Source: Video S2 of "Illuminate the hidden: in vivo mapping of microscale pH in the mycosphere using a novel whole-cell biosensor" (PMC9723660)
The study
The authors built a pH-reporting strain of the cyanobacterium Synechocystis sp. PCC6803, with the ratiometric GFP variant pHluorin2 in its periplasm, and use single cells to read the pH outside them near hyphae of the fungus Coprionopsis cinerea.

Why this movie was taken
It is the time-lapse with the fungus present. Reporter cells (small round or paired bodies) lie in a layer between an agarose pad (starting pH 6.9, 25 °C) and the dish bottom; the fungal inoculum is out of view, 2.5 mm from the observed area (about 0.4 × 0.8 mm). Single panel, apparently bright-field (grey) merged with 510 nm emission excited at 475 nm (red) and 395 nm (blue). By calibration, cells look purple at pH 7, pink at pH 6, red at pH 5. One image per hour for about 48 h; the red number (0 to 47) is apparently hours. Scale bar 50 µm. Black bands are padding.

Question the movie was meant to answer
Does the pH reported by the cells change over the recording, and if so, when and where relative to any hyphae in view?

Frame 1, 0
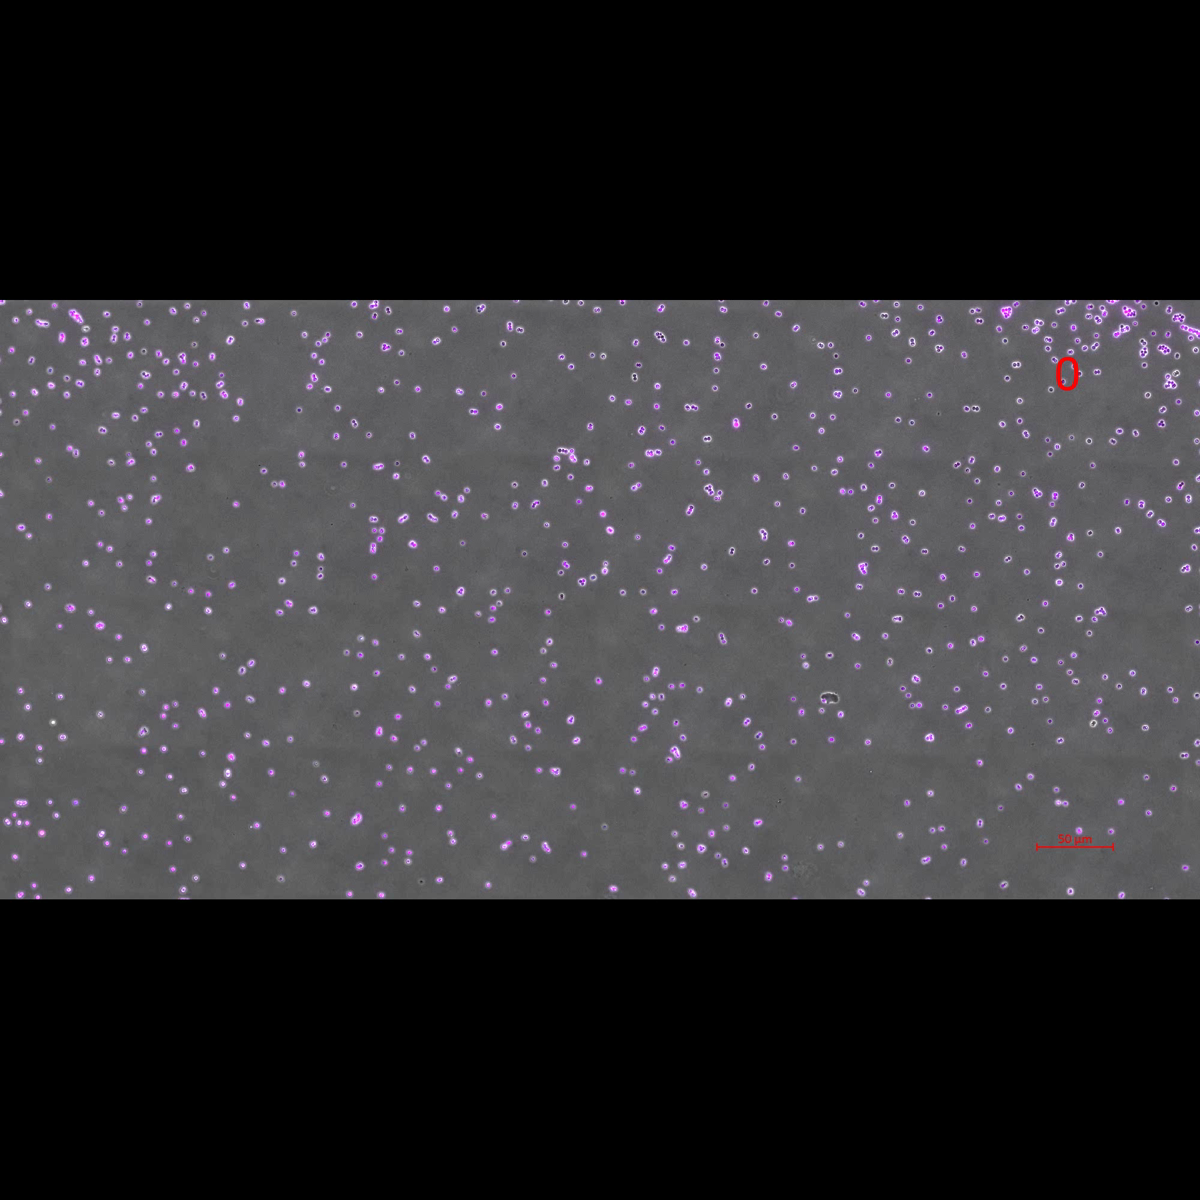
The living pH sensors here are *Synechocystis* cells, photosynthetic cyanobacteria that carry pHluorin2 in the periplasm, the thin compartment between the inner and outer membranes. Small ions generally pass through the outer membrane, so the periplasm should follow the pH just outside each cell, whereas the cytoplasm regulates its own. As protons bind, pHluorin2 is excited less well at 395 nm and better at 475 nm. The balance between the two therefore reports acidity largely independently of how much sensor a cell makes.

The experiment asks whether *Coprionopsis cinerea*, inoculated 2.5 mm away, alters this pH as it grows. Fungi commonly acidify their surroundings by pumping out protons and secreting organic acids. Acid could diffuse ahead of the mycelium or stay close to individual hyphae, and cells spread across the layer can distinguish these.

At hour 0 the fungus has not arrived: no hyphae cross the field. The cells lie as singles, pairs typical of binary fission, and a few clusters. Nearly all show a mixed signal from both excitations, consistent with near-neutral pH and the pad's starting value of 6.9. Brightness differs between neighbours, probably through sensor content or focus, but no acidic zone stands out. This is the baseline.

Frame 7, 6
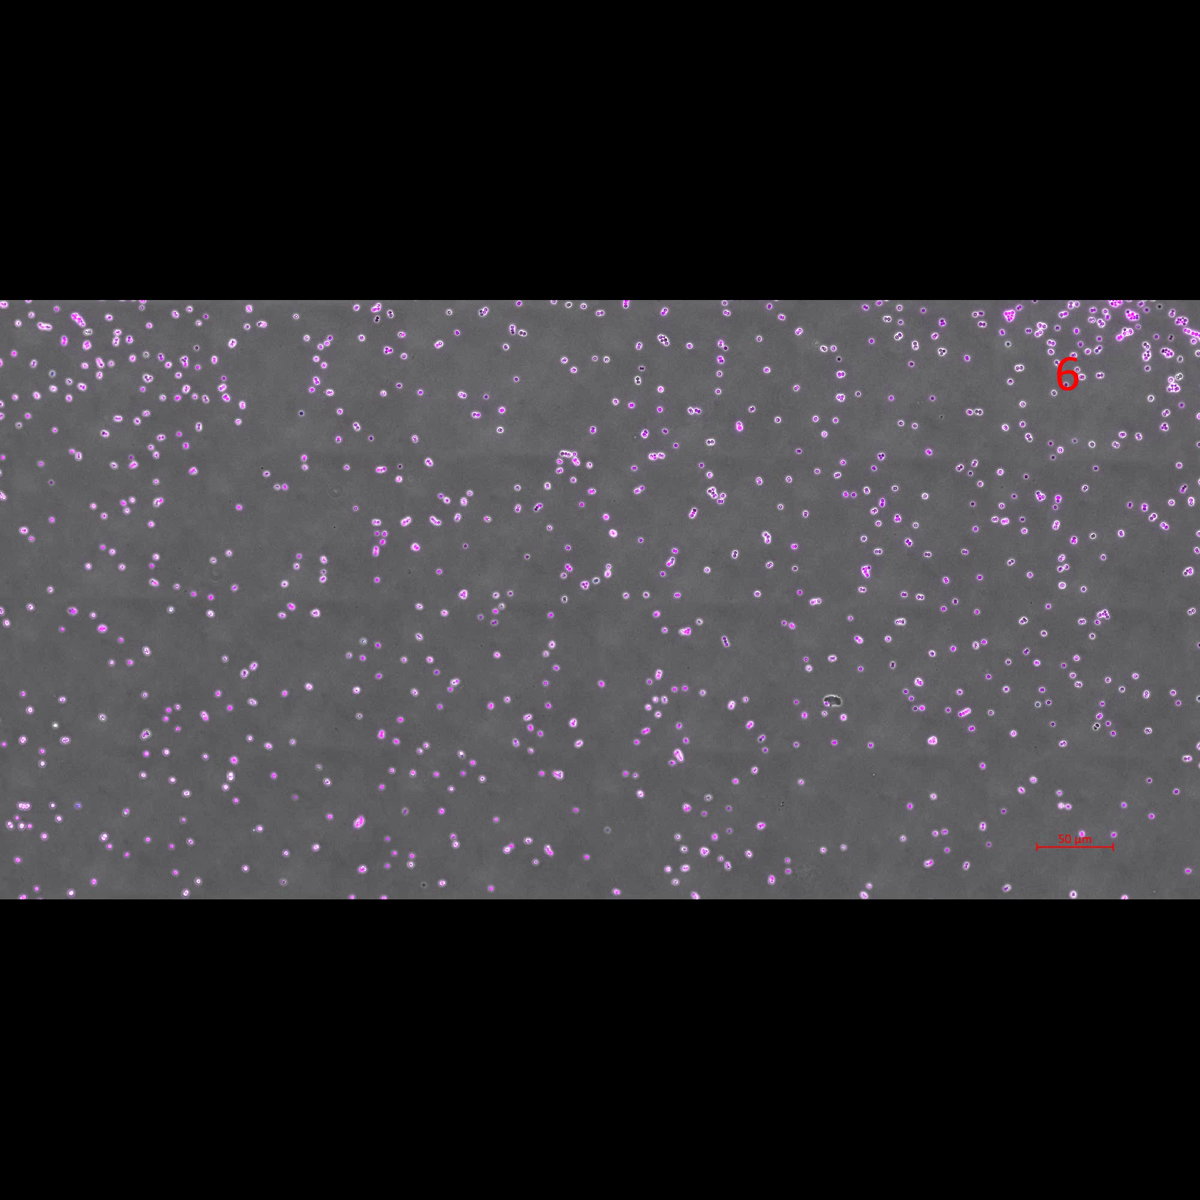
The reporter cells sense a slightly more acidic periplasm, or at least drift that way, before any fungus is in view. The balance of pHluorin2 excitation moves from 395 nm toward 475 nm, fastest over the first hours: the typical 475:395 ratio rises from about 0.6 to 0.8. Singles, pairs and clusters shift together and by nearly the same amount on every side of the field, so no acidic front crosses the layer. Most cells still give a mixed signal, so any pH drop is small, probably about half a unit or less.

With no hyphae here, contact cannot be the cause. The study's companion recording, in which no hyphae ever appear and which is presumably the fungus-free control, shows a proportional rise only slightly smaller over these six hours. Most of the early shift therefore probably needs no fungus. The cells may be settling to the pad's pH, or their own respiratory CO2 may be acidifying a thin, weakly buffered layer; uneven early bleaching or settling of the two excitation forms could mimic such a drift.

The cyanobacteria stay in place, and no clear wave of division appears, so the same individuals can be compared later.

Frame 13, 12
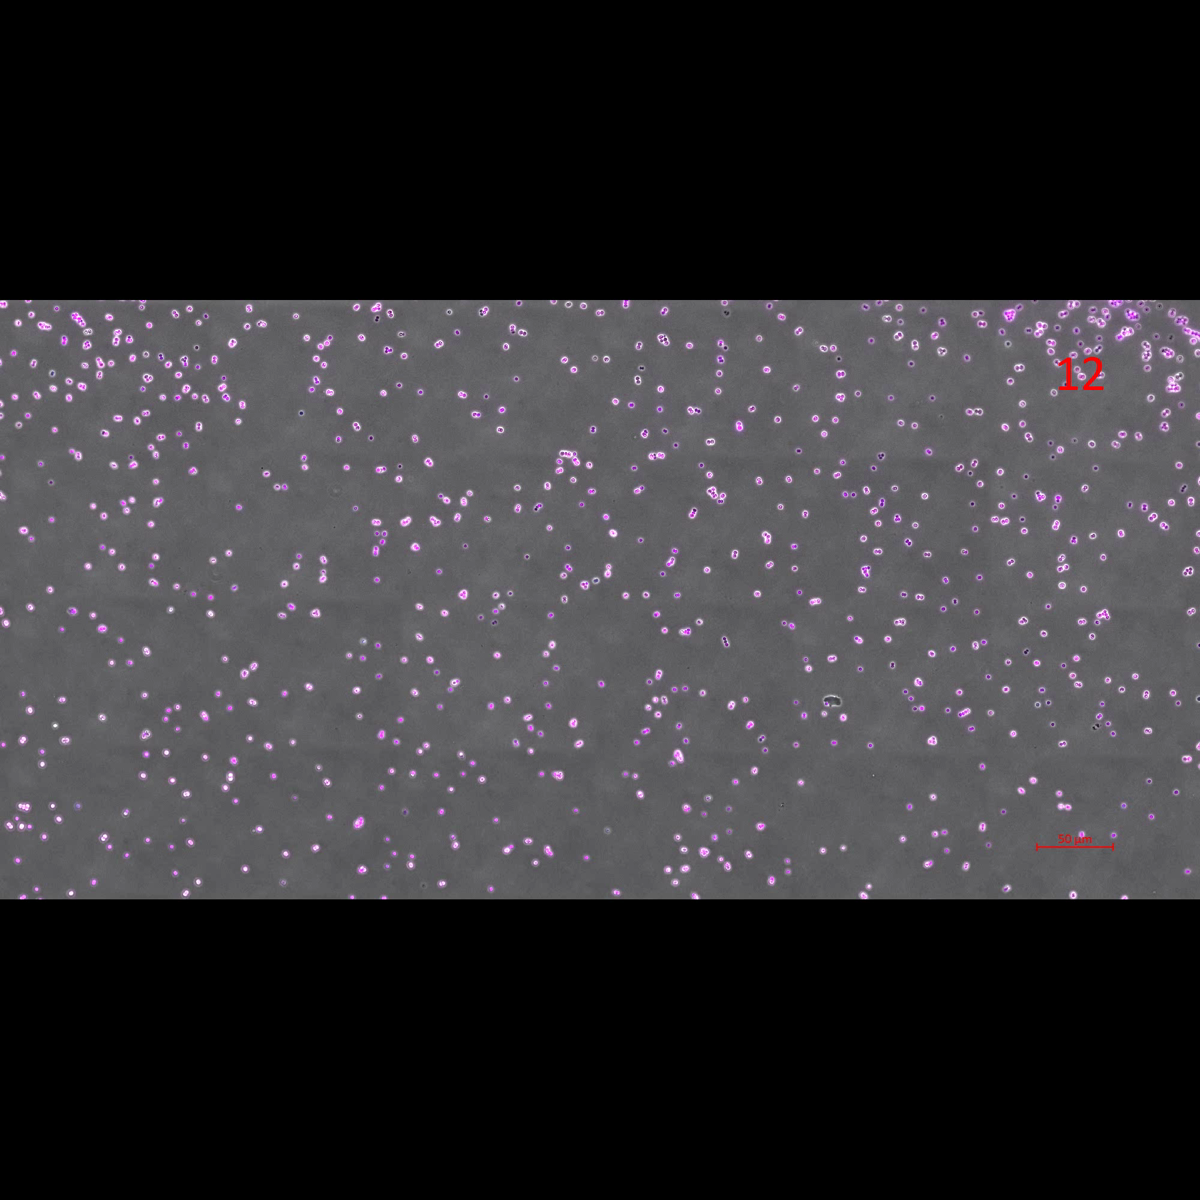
The reporter cells go on sensing a slow fall in pH, still with no fungus in view. Their pHluorin2 balance keeps moving toward 475 nm excitation, more gently than in the first hours but steadily: the 475:395 ratio climbs from about 0.8 to 0.9, hour by hour and to the same extent across the layer. No side turns acidic first.

This is where the layer begins to part from the presumed control. In the companion recording without hyphae, the ratio stops rising at about hour 9 to 10, as expected of cells that have settled. Here it does not stop. A plateau there also argues against simple bleaching, provided the exposures were alike. Acid released by the mycelium, probably still crossing the 2.5 mm gap, may already be diffusing through the pad ahead of the hyphae. With one field of each kind, this remains an inference.

The same cyanobacteria hold their positions to within about a micrometre, without clear division, so the trend comes from the same individuals and not from cells entering or leaving.

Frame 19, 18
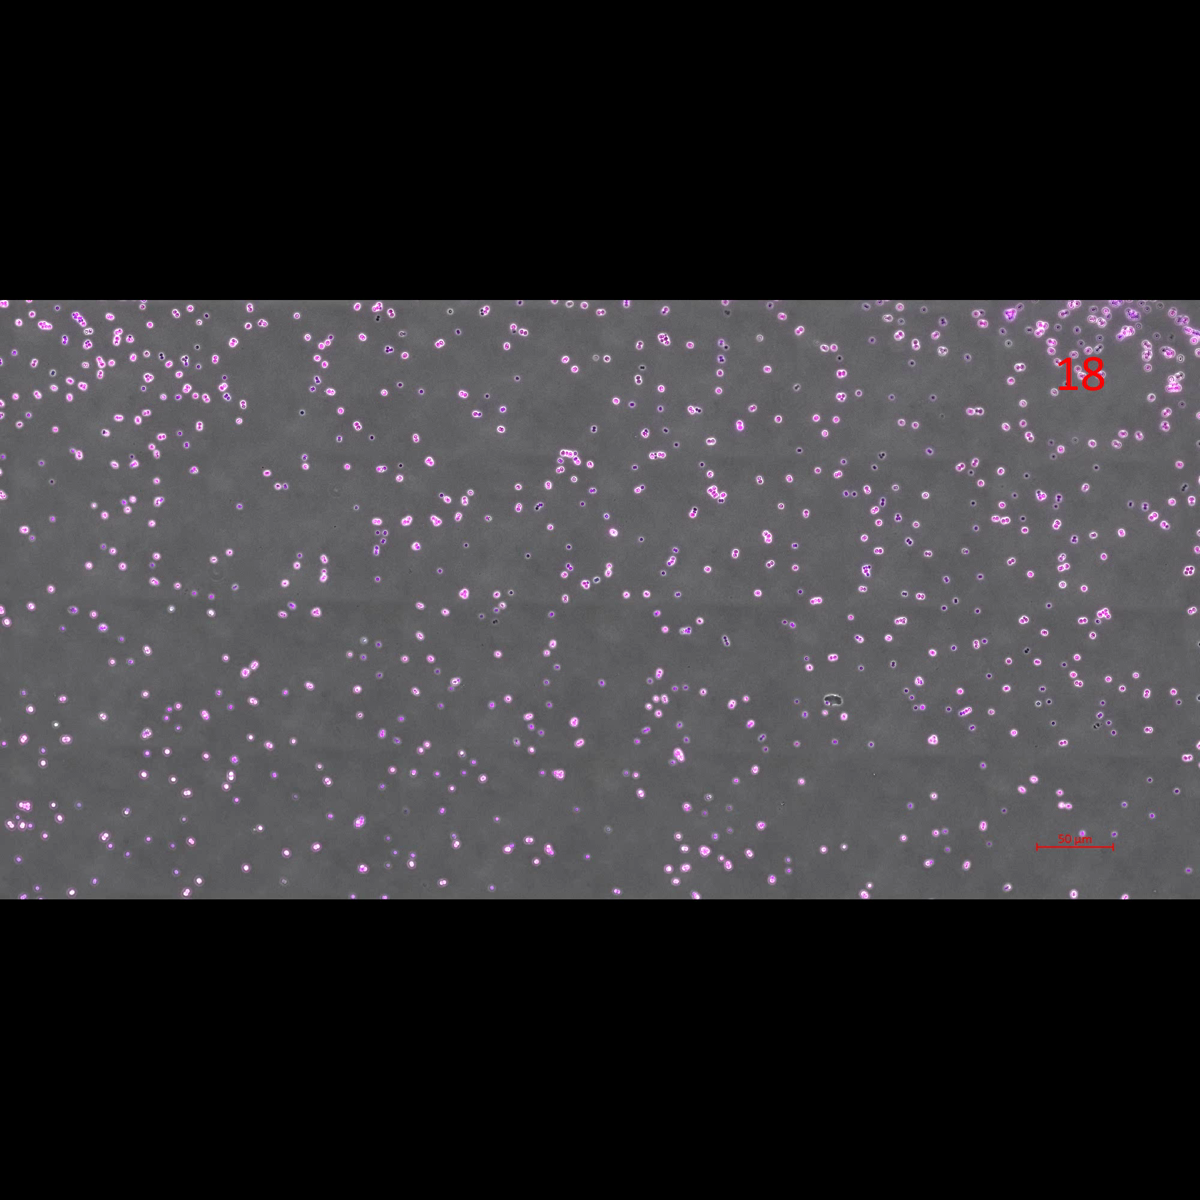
The reporter population is splitting in two while the pH goes on falling, and still no hypha has entered. Most cells stay bright and keep moving toward 475 nm excitation, their 475:395 ratio rising from about 0.9 to 1.1. The drift is as fast as in the previous six hours, whereas the companion recording without hyphae is flat over this period. That favours a diffusible influence from the approaching fungus over the pad, the cells' own CO2 or bleaching.

A second group, scattered among the first, now fades. These cells lose signal at both excitations, slightly more at 475 nm, so they look relatively rich in the 395 nm form; about one cell in ten has lost half its fluorescence by hour 18. Protons diffuse across the few micrometres between neighbours in well under a second, so a fading cell beside a bright one is not in a separate alkaline pocket. It is more probably losing sensor or viability, and its ratio should not be read as pH.

The bright cells meanwhile brighten and seem to enlarge slightly, and some rounded singles start to look two-lobed, as in early fission, without separating. No acidic front crosses the layer.

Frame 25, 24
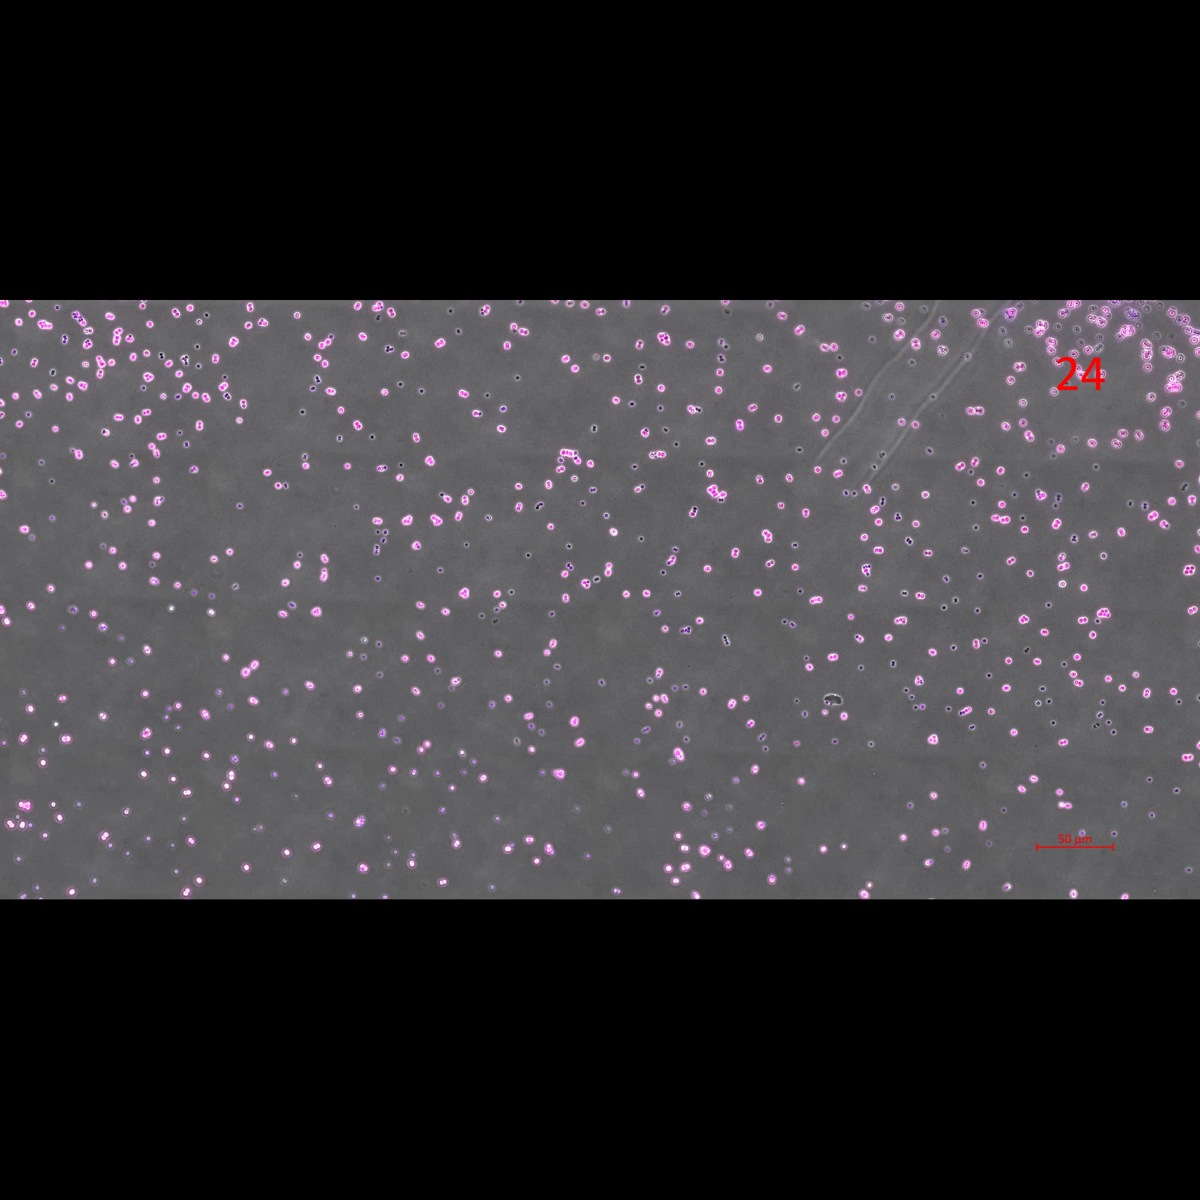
The fungus has arrived: two *Coprinopsis* hyphae enter from the upper edge, right of centre, and run almost parallel across the cell layer. Neither was present at hour 23, yet by hour 24 they reach roughly 130 to 150 µm into view, so their tips advanced at least about 2 µm per minute. Fungal hyphae extend this way by turgor and by delivering wall material to the apex. Their straight, unbranched form suggests leading, exploring hyphae. They are faint, probably lying slightly out of the cells' focal plane, and the cyanobacteria they pass are not displaced.

The bright reporters have leaned further toward 475 nm excitation, to a ratio of about 1.2, steadily and across the whole field. This drift began long before the hyphae entered, so contact did not start it. Because it is absent over these hours in the companion recording without hyphae, diffusible fungal acid is the best explanation. Cells beside the new hyphae do not yet look more acidic than distant ones.

The fading of the second group peaks in these six hours. More than a third of the cells have now lost at least half their fluorescence, almost all before a hypha came near and with no clustering in space, so touch by hyphae cannot be responsible. Only about a tenth do so in the companion recording even by its end. Acid or another diffusible fungal product may be harming susceptible cells, but a difference between cell batches is possible too.

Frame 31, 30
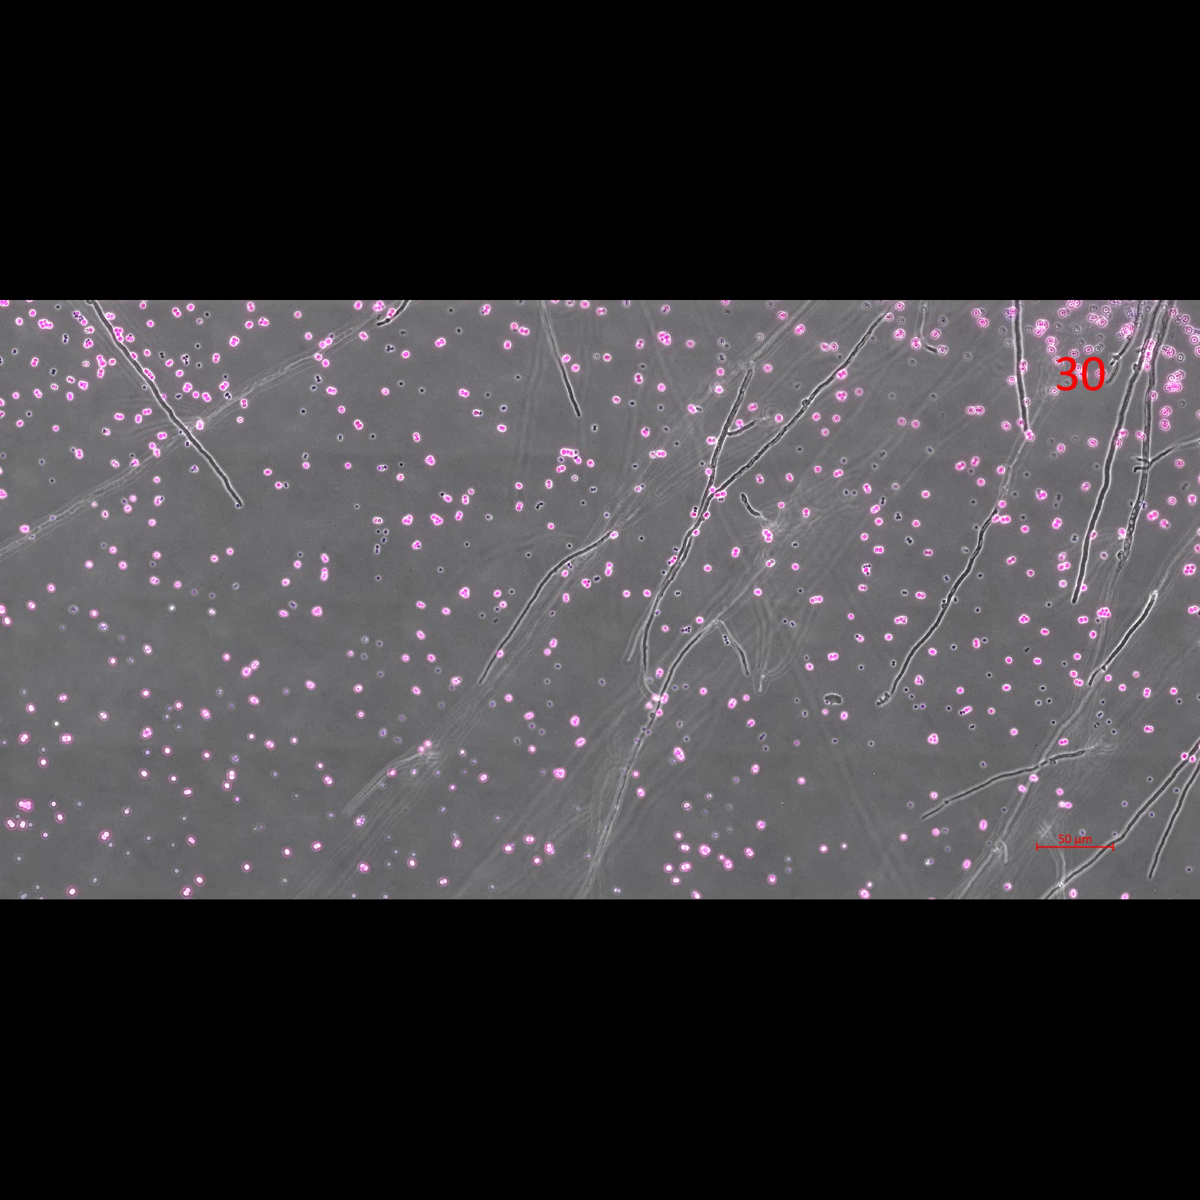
*Coprinopsis* has turned from exploration to colonization. The first hyphae advanced about 240 µm in the hour to 25, roughly 4 µm per minute, and reached the lower edge by about hour 26. From hour 27, sharply focused hyphae appear among the cyanobacteria, some continuing from blurred stretches, so they probably grow down from the pad into the cell layer. One tip there advances about 100 µm in the hour to 28. Short side branches follow by hours 29 to 30, filling space behind the leaders, and other hyphae cross the upper left.

The acidification speeds up as the mycelium moves in. The bright reporters' 475:395 ratio rises from about 1.2 to 1.4, faster than in the preceding 18 hours, probably to below pH 6. The faster fall fits an acid source that is now close and growing. It is still field-wide: cells in the largely hypha-free lower left shift as much as the rest, and cells newly touched by hyphae do not shift more than distant ones. Acid is therefore probably spreading through the thin layer faster than it builds up at a hyphal surface. Most cyanobacteria stay in place as hyphae pass, and few more cells begin to fade, so the loss of signal does not follow contact.

